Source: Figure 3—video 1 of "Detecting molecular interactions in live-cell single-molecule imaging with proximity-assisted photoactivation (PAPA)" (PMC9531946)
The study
The authors label proteins in living human U2OS cells with pairs of rhodamine-type dyes, image single molecules, and test whether exciting one dye (the "sender") affects a second dye (the "receiver") that has gone dark, and whether this depends on the two being close.

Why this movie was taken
It uses a protein pair whose binding can be switched on. Cells express FRB-Halo labelled with the sender JF549 and FKBP-SNAPf labelled with the receiver JFX650; rapamycin makes FRB and FKBP bind. Both colours shown are false colours for the JFX650 signal, excited with red light (639 nm). Each numbered pair is one cell: left (violet) around a 405 nm pulse, right (green) around a 561 nm pulse. Each panel is a maximum-intensity overlay of three pulse cycles, with the pulse halfway through the movie. Cells 1–15: before rapamycin (- Rapa); 16–29: after 1 µM rapamycin (+ Rapa). About 7.5 ms per frame, shown at 0.22× speed. Scale bar 10 µm.

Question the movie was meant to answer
How does the receiver signal respond to each pulse colour, and does rapamycin make a difference?

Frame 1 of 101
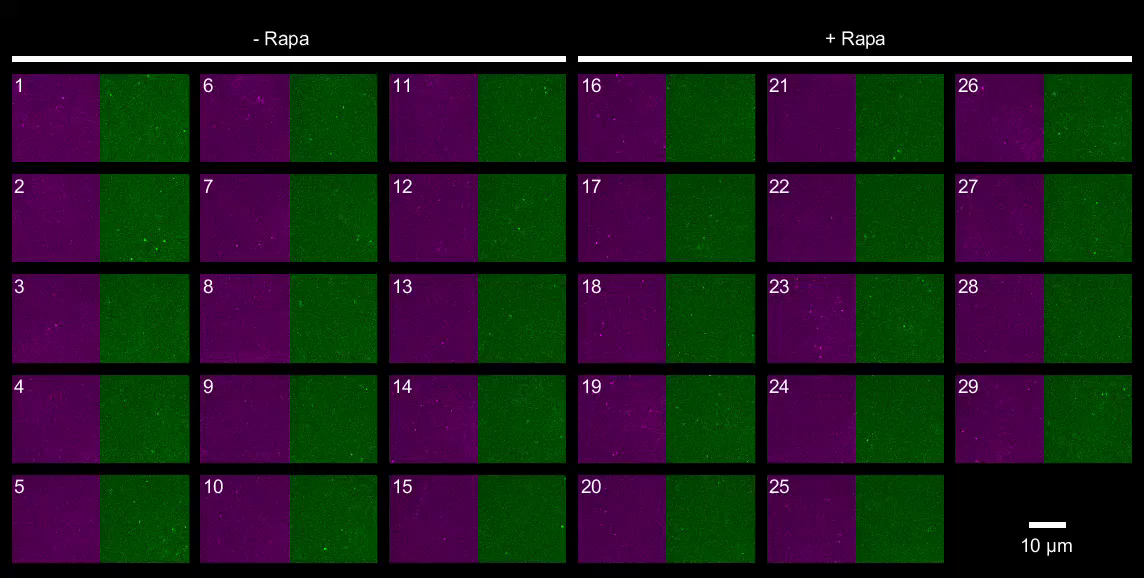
Each U2OS cell expresses two separate proteins: FRB-Halo, carrying the sender JF549, and FKBP-SNAPf, carrying the receiver JFX650. FRB comes from the kinase mTOR and FKBP is rapamycin's cellular receptor; the two bind each other very weakly until rapamycin fills the pocket between them and holds them together, bringing the dyes within nanometres. Red light makes JFX650 fluoresce but also drives molecules into a long-lived dark state, so a dark receptor-side protein is still present, only invisible. Violet light is known to reactivate such rhodamine dyes directly, and should therefore report dark FKBP whether or not it has a partner. Green light mainly excites JF549, so it tests whether an excited sender can wake a nearby receiver.

Now, before either pulse, most of the FKBP-bound JFX650 is probably in that dark state: only a few faint, isolated points, likely single molecules, stand out in each cell, even though each panel overlays three cycles. This sparse baseline appears in both pulse panels and both with and without rapamycin, with some variation between cells. Rapamycin therefore causes no obvious difference yet. Low signal cannot reveal whether FRB and FKBP are bound; the pulses have to ask that.

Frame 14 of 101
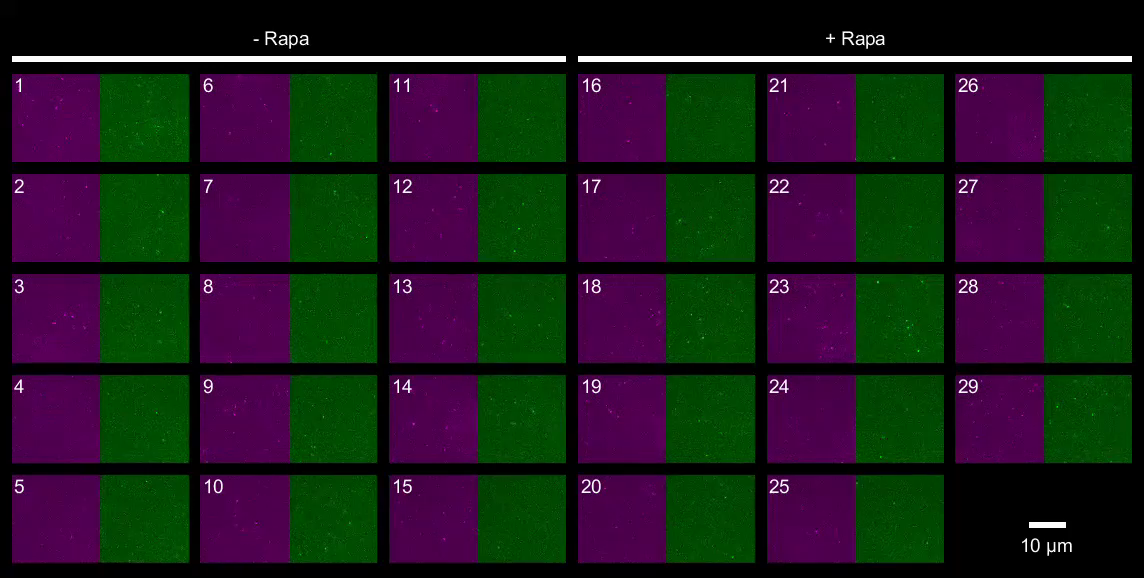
The receiver stays at its sparse baseline over these roughly 100 ms. In each cell a few FKBP-bound JFX650 molecules shine at any moment, and the set of visible points keeps changing without a lasting rise or fall. This turnover suggests a rough balance: red light probably sends bright molecules back into the dark state or bleaches them, while a few dark ones recover spontaneously or through weak reactivation by the red light itself. Movement of labelled FKBP into and out of focus would look much the same, and these frames cannot separate the two.

Cell 23 shows more points than most in both pulse panels, which probably reflects more labelled FKBP rather than more binding, since neither pulse has come. Cells with and without rapamycin still overlap, so bringing FRB and FKBP together does not by itself visibly wake the receiver. This steady baseline is the reference for judging each pulse.

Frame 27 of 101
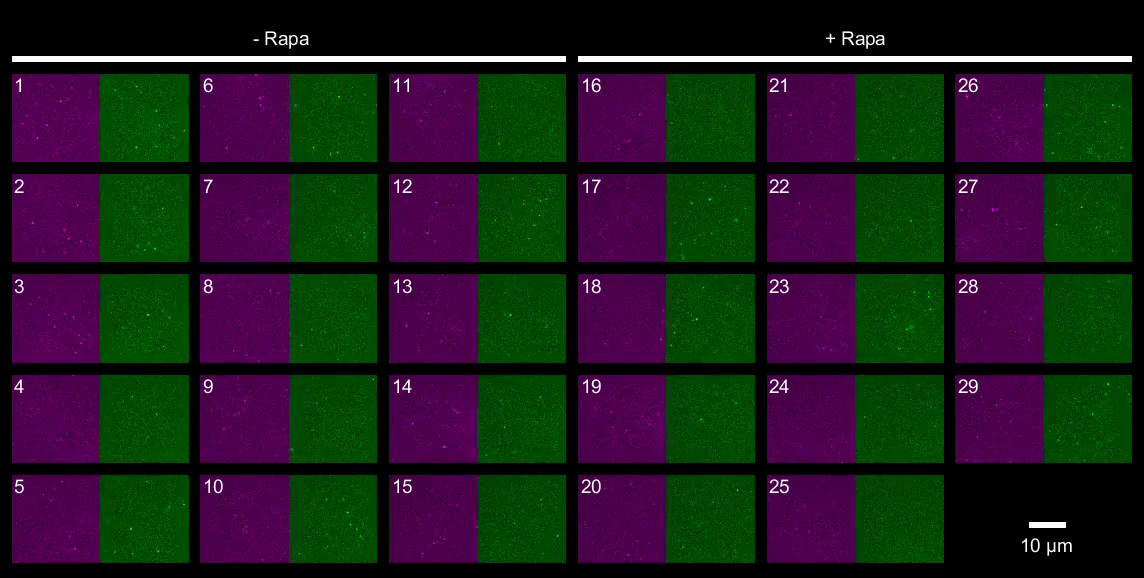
The receiver population is still at its resting balance, about 200 ms in and with neither pulse yet given. A few FKBP-bound JFX650 molecules shine in each cell and are soon replaced by others. Cell 23 loses many of its points and then shows several again, and cell 26 ends with more than it began with, but both changes are within the ongoing flicker. The finer speckle that spreads over every panel at once is probably image noise or video compression, not dark receivers waking up.

If the labelled FKBP is freely soluble, a protein this small could diffuse a micrometre or so within a few frames and leave focus, so movement may account for much of the turnover. Cells with and without rapamycin still overlap. Red light alone therefore gives no visible sign of FRB–FKBP pairing, as expected if detecting it requires exciting the sender.

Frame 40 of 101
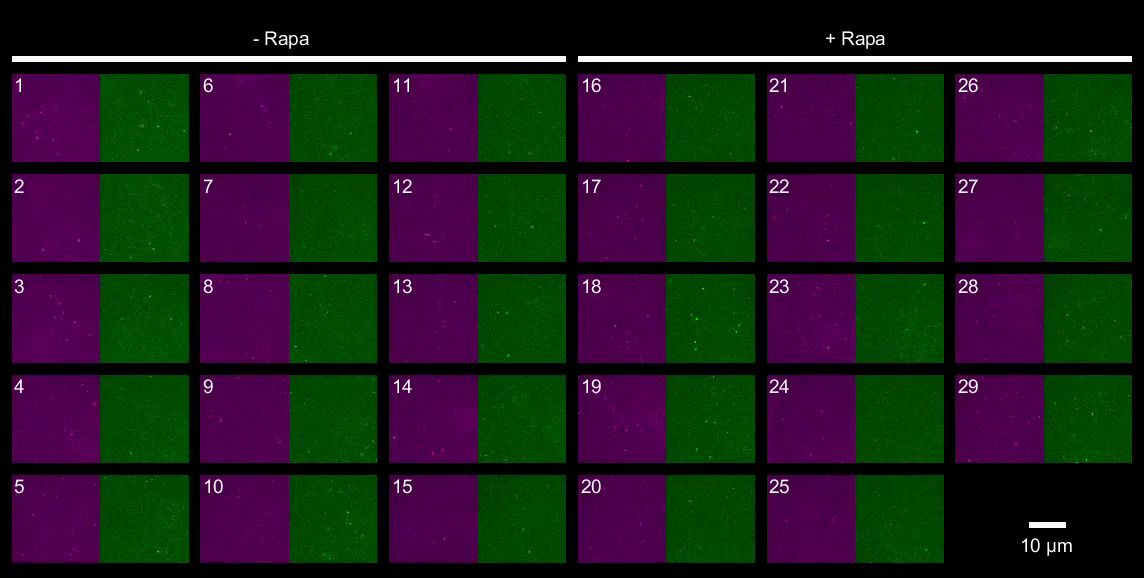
The resting balance still holds at about 290 ms, roughly 80 ms before the pulses. FKBP-bound JFX650 molecules keep appearing and disappearing, with no lasting trend shared across the cells. Cell 2 nearly empties, briefly shows several points and then loses most again. Cell 18 now shows a small group of points in its green-pulse panel, but no green light has arrived, so rapamycin-bound sender cannot have woken them. Such groups probably come from chance recovery or from molecules drifting through focus. The fine speckle fades in every panel together, which supports an imaging origin rather than receivers going dark.

The supply of visible receivers neither visibly runs out nor builds up under red light, with or without rapamycin. A response to a pulse should therefore stand out as an abrupt rise across many cells at once, well above these scattered, short-lived fluctuations.

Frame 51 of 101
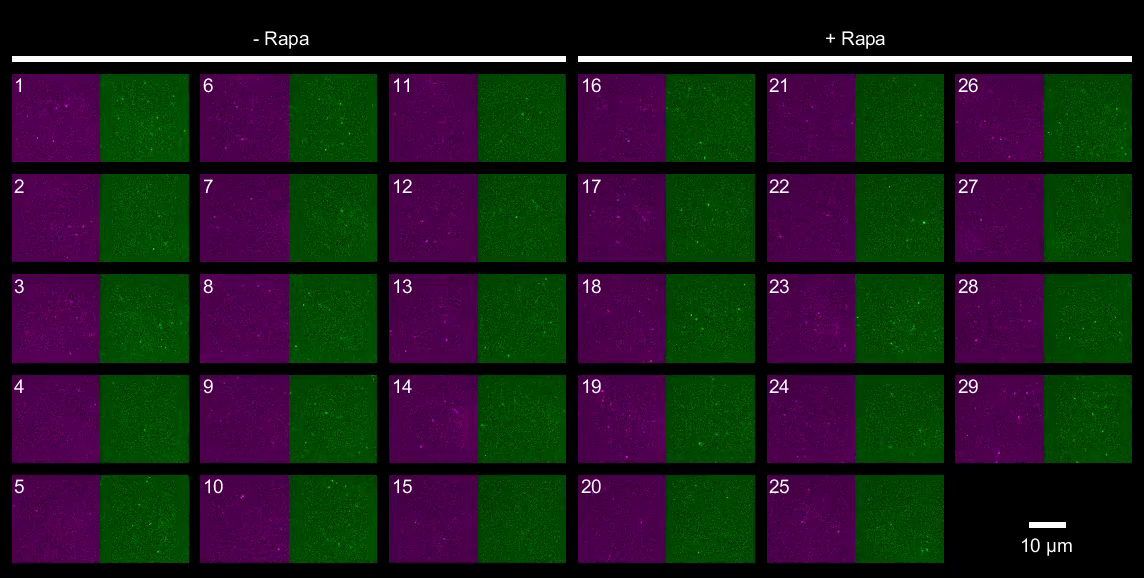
The receiver is still at rest about 375 ms in, at the midpoint where the pulses are due. A few FKBP-bound JFX650 molecules keep appearing and vanishing in each cell, without the abrupt rise across many cells that would mark a response. Cell 23 shows several points in its green-pulse panel, but this is within its earlier range. The sudden return of fine speckle in every panel, with and without rapamycin, again fits compression rather than receivers waking.

In cell 22, one bright point holds the same place to within about 0.3 µm throughout this interval, with brief dimming, in the green-pulse panel. Freely diffusing FKBP would leave such a spot within a frame or two, so this is probably an anchored receiver, or dye stuck to a structure. Not all labelled molecules are therefore diffusing quickly. Because overlaid cycles hide how long any one molecule lasted, the spot may also be a site occupied more than once.

Nothing yet distinguishes direct violet reactivation from sender-dependent green reactivation. Because the pulses may only just be arriving, this quiet frame is best read as the end of the baseline, not as a failure to respond.

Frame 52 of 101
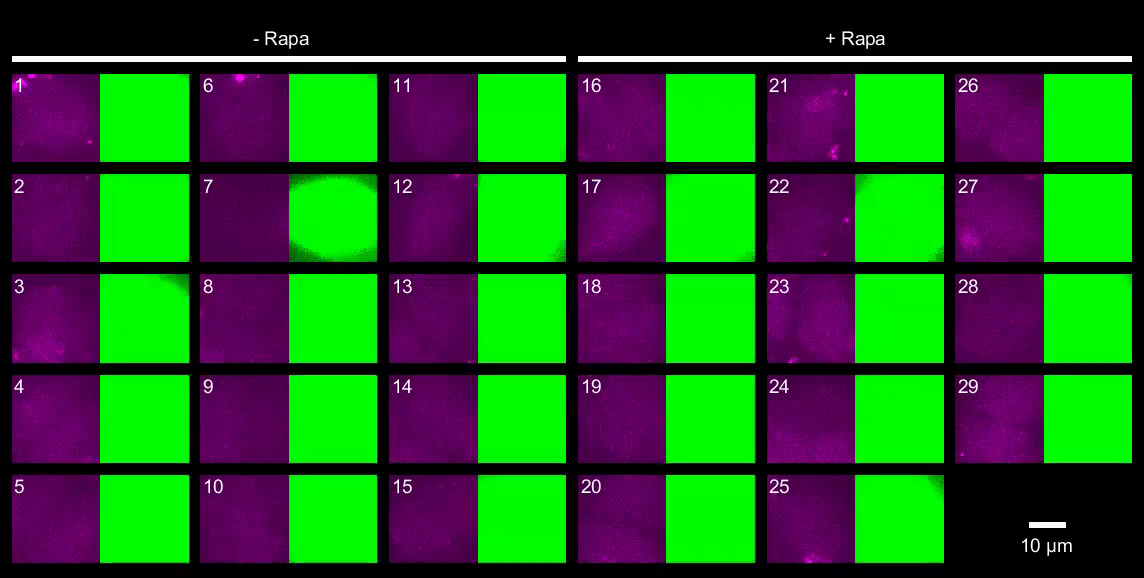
The pulses arrive now, about 380 ms in, but this flash is probably not the receiver's answer. Green light strongly excites JF549, so FRB-Halo emission leaking into detection most likely explains why nearly every green-pulse panel saturates within one frame. It does so with and without rapamycin, showing that plenty of sender is excited whether or not FKBP is bound. Cell 7 is the exception: its four corners all stay below saturation, so it probably carries the least sender. Its central oval could be a nucleus, but a cell this evenly framed could also be showing the fall-off of the illumination, and cells 3, 12, 22 and 25 likewise dim at one or more corners.

Under violet light, most cells instead give a weak, diffuse, roughly cell-shaped glow, with bright clumps in some, such as cells 1, 6 and 21. Cell 7 barely glows at all, which suggests that the diffuse part includes sender emission; the clumps are probably autofluorescence, perhaps from lysosome-like granules. The scattered receiver points largely vanish there, as expected if red light is off during the pulse. Receiver reactivation therefore cannot be judged until the flash ends, when JFX650 is seen by red light again.

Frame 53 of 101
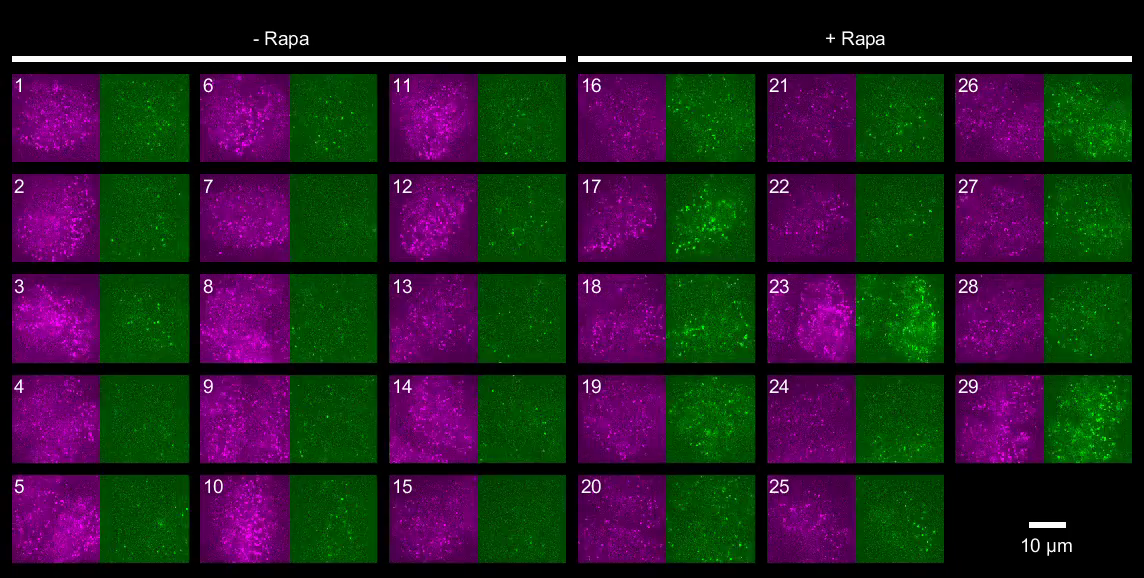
Dark receivers wake within one frame of the pulses ending, about 390 ms in, and the two pulses reveal different amounts of the pool. After violet light, FKBP-bound JFX650 lights up densely in most cells with and without rapamycin, confirming a large dark reserve that violet can reactivate without a bound partner.

After green light, cells without rapamycin also respond, but modestly: nearly all rise to roughly four times as many visible points as before the pulse. Only cell 7 hardly changes, although violet wakes it normally. That cell gave the dimmest green flash, so a shortage of sender probably explains its silence, and chance encounters with sender probably account for much of the small response elsewhere. With rapamycin the rise is about tenfold, strongest in 17, 18, 19, 23, 26 and 29.

Receiver abundance does not explain this, because the violet response is generally weaker with rapamycin. Relative to violet, green brightens every rapamycin-treated cell by at least about a quarter as much, but no untreated cell by more than about a seventh; related studies use this green-to-violet ratio to read proximity (PMC12132478). The simplest reading is that rapamycin holds FKBP beside FRB, where excited JF549 can reactivate the receiver; how the excitation acts cannot be seen here. Cells 22 and 25 respond least among treated cells, and both have some unsaturated corners in the flash, so low sender may contribute.

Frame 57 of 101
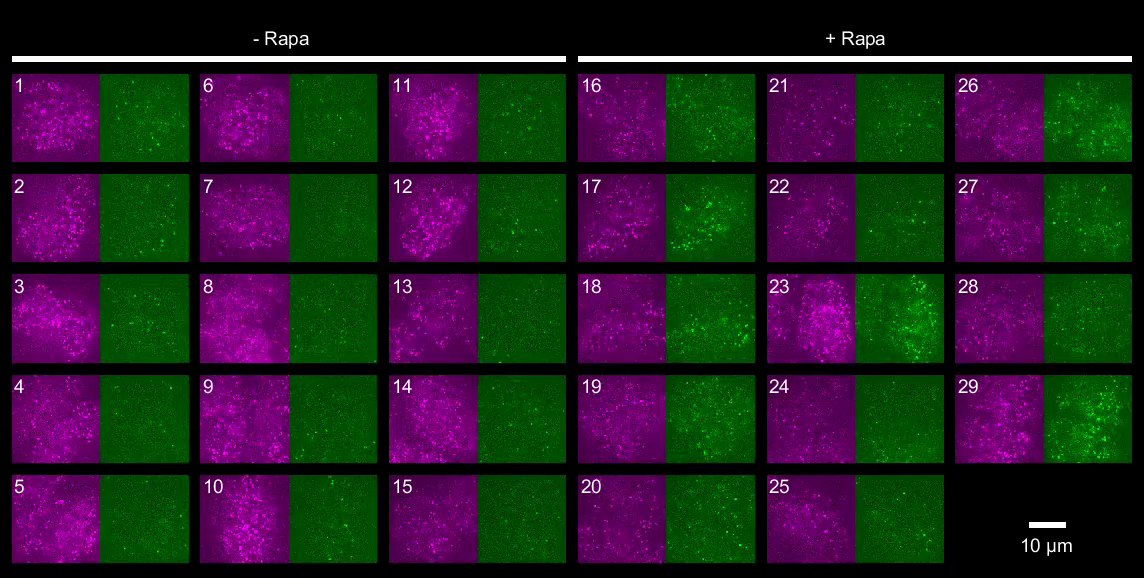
The woken receivers stay lit for at least 30 ms after the pulses and decline only slowly, losing about a sixth of their added signal, so reactivation returns JFX650 to a state that red light can excite repeatedly. Excited JF549 emits for only nanoseconds, so this persistence argues against leftover sender fluorescence. After green light, the contrast holds: cells 17, 18, 19, 23, 26 and 29 keep many FKBP points, and cell 16 still shows as many as at first. Cells without rapamycin have far fewer, yet most remain above their sparse baseline, so their small response is also made of receivers that stay woken. Cells 22 and 25 remain weak, so the response to rapamycin is graded.

After violet light, dense signal also persists with and without rapamycin, but its haze and crowding ease in several cells. Red light is probably sending molecules dark again or bleaching them, while diffusion out of focus removes others. In cell 23, both pulses wake receivers in broadly overlapping regions, as expected if green light reactivates part of the same FKBP pool that violet reveals.

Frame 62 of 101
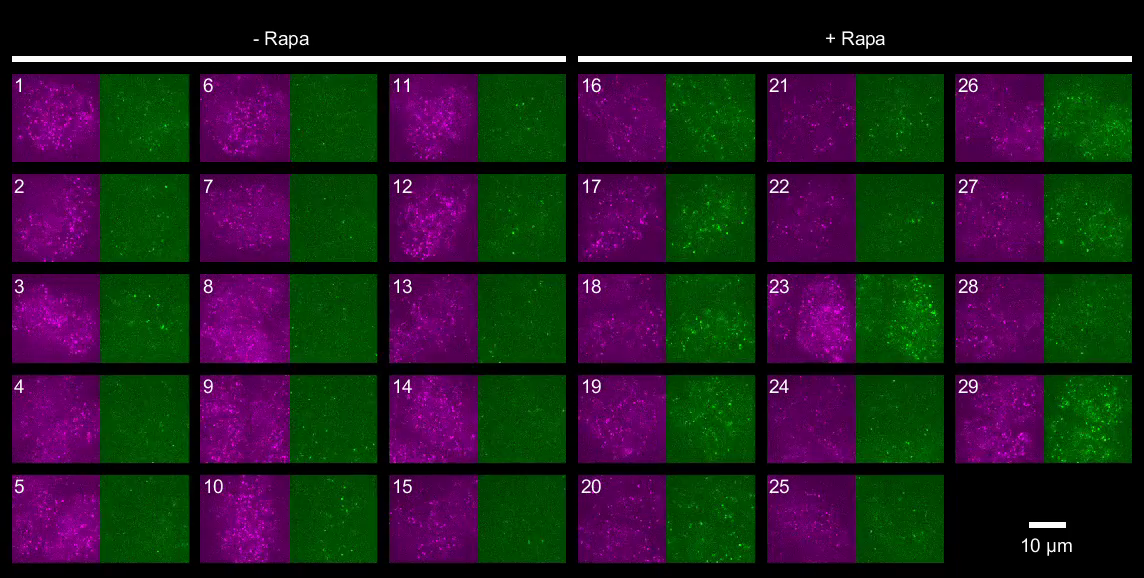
About 75 ms after the pulses, the woken receivers are still decaying slowly, with no new burst. After green light, cells 17, 18, 19, 23, 26 and 29 remain rich in FKBP-bound JFX650, each having lost roughly a quarter to two fifths of its added signal. Cells 16, 20 and 21 fade at about the same pace and still show many points. Without rapamycin the much smaller green-woken set also lingers, at roughly two to three times the resting number of points on average, so it too is made of woken receivers rather than a momentary flash.

After violet light, the haze and crowding ease further in cells such as 7 and 14, yet dense signal persists. The violet-woken receivers fade at the same rate with and without rapamycin, so having FRB bound does not visibly alter how long a woken receiver lasts. Both routes leave receivers visible for tens of milliseconds, as expected if they return JFX650 to the same bright state and red light then sets how long it lasts.

The fading therefore need not report FRB letting go of FKBP: rapamycin complexes are known to last far longer, and a woken receiver can stay bright without its partner. Darkening, bleaching and diffusion out of focus remain the likely losses.

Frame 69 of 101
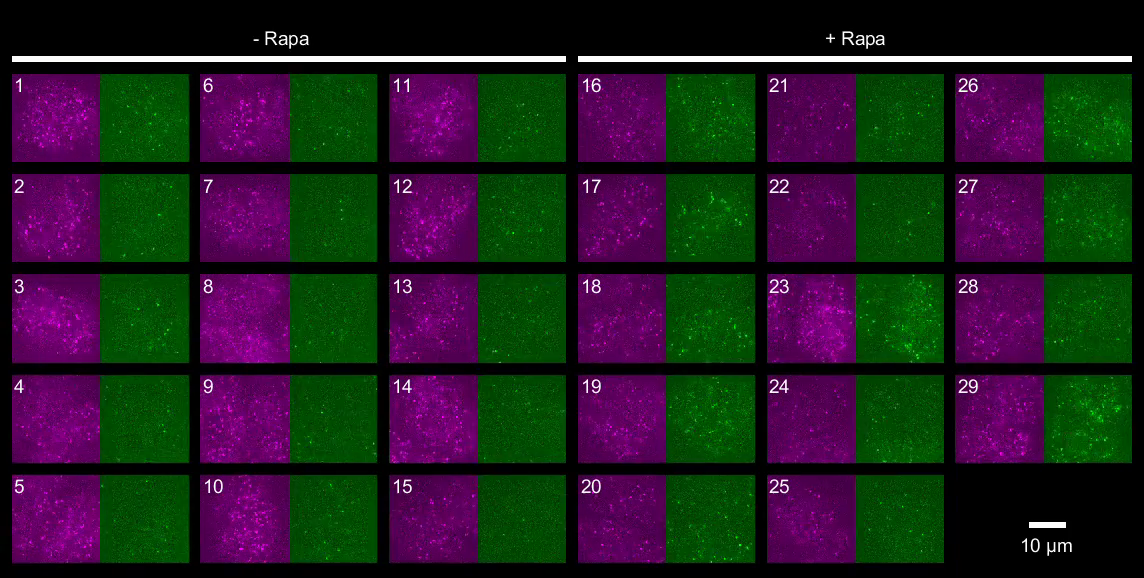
The woken receivers keep draining back toward rest, now about 130 ms after the pulses, and the two routes lose signal at nearly the same pace. Roughly 64% of the violet-woken signal and 58% of the green-woken signal remain in rapamycin-treated cells. Cell 23 shows this well: its violet-woken FKBP has thinned from a crowded field to more separate points, and its green-woken set has thinned and dimmed too. Cell 29 has also lost some of its green-woken receivers. The similar fading supports the idea that violet light and excited sender restore the same bright state, which red light, bleaching and diffusion then deplete. The small lag of the violet signal may come from its thicker out-of-focus haze, where red light could be weaker, but that is a guess.

Rapamycin's effect outlasts this loss. Cells 17, 18, 19, 23, 26 and 29 still hold far more green-woken points than cells without the drug, whose smaller response has itself shrunk to about twice the resting number. In cells 23 and 29 the remaining points keep to much the same regions. That does not prove anchoring, because even soluble FKBP would probably travel only a micrometre or two in these 50 ms.

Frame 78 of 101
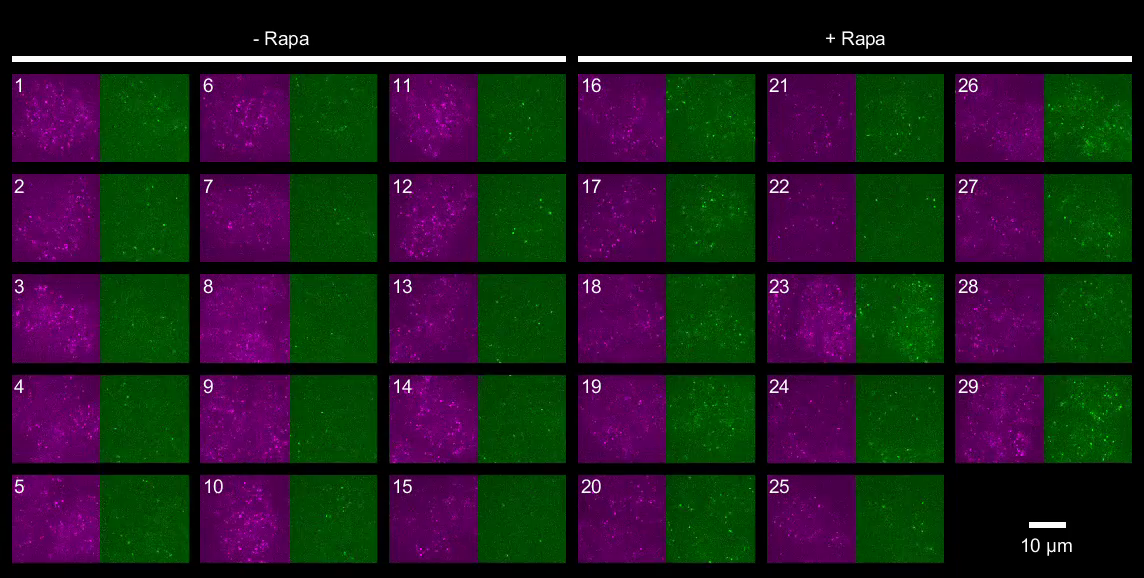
The woken receivers continue their slow return toward rest, now almost 200 ms after the pulses, and no second wave of reactivation appears. Among the rapamycin-treated cells, 17 and 18 have lost many of their brightest green-woken FKBP points, and cell 23 has thinned further. Cells 23, 26 and 29 still stand clearly above the cells without the drug, and cell 19 more modestly. The contrast is therefore shrinking as JFX650 leaves its bright state, not necessarily because FRB and FKBP are separating.

The violet-woken pool drains too: cells 3 and 7 show fewer points, and the haze in cell 8 eases. That haze probably comes from out-of-focus or fast-moving receivers, so its loss suggests that escape from focus is not the only drain: red light is probably also darkening or bleaching molecules through the cell's depth. Cells 1, 10 and 12 nevertheless keep many violet-woken points without rapamycin, so a long-lasting signal needs no partner, only a receiver that has been woken.

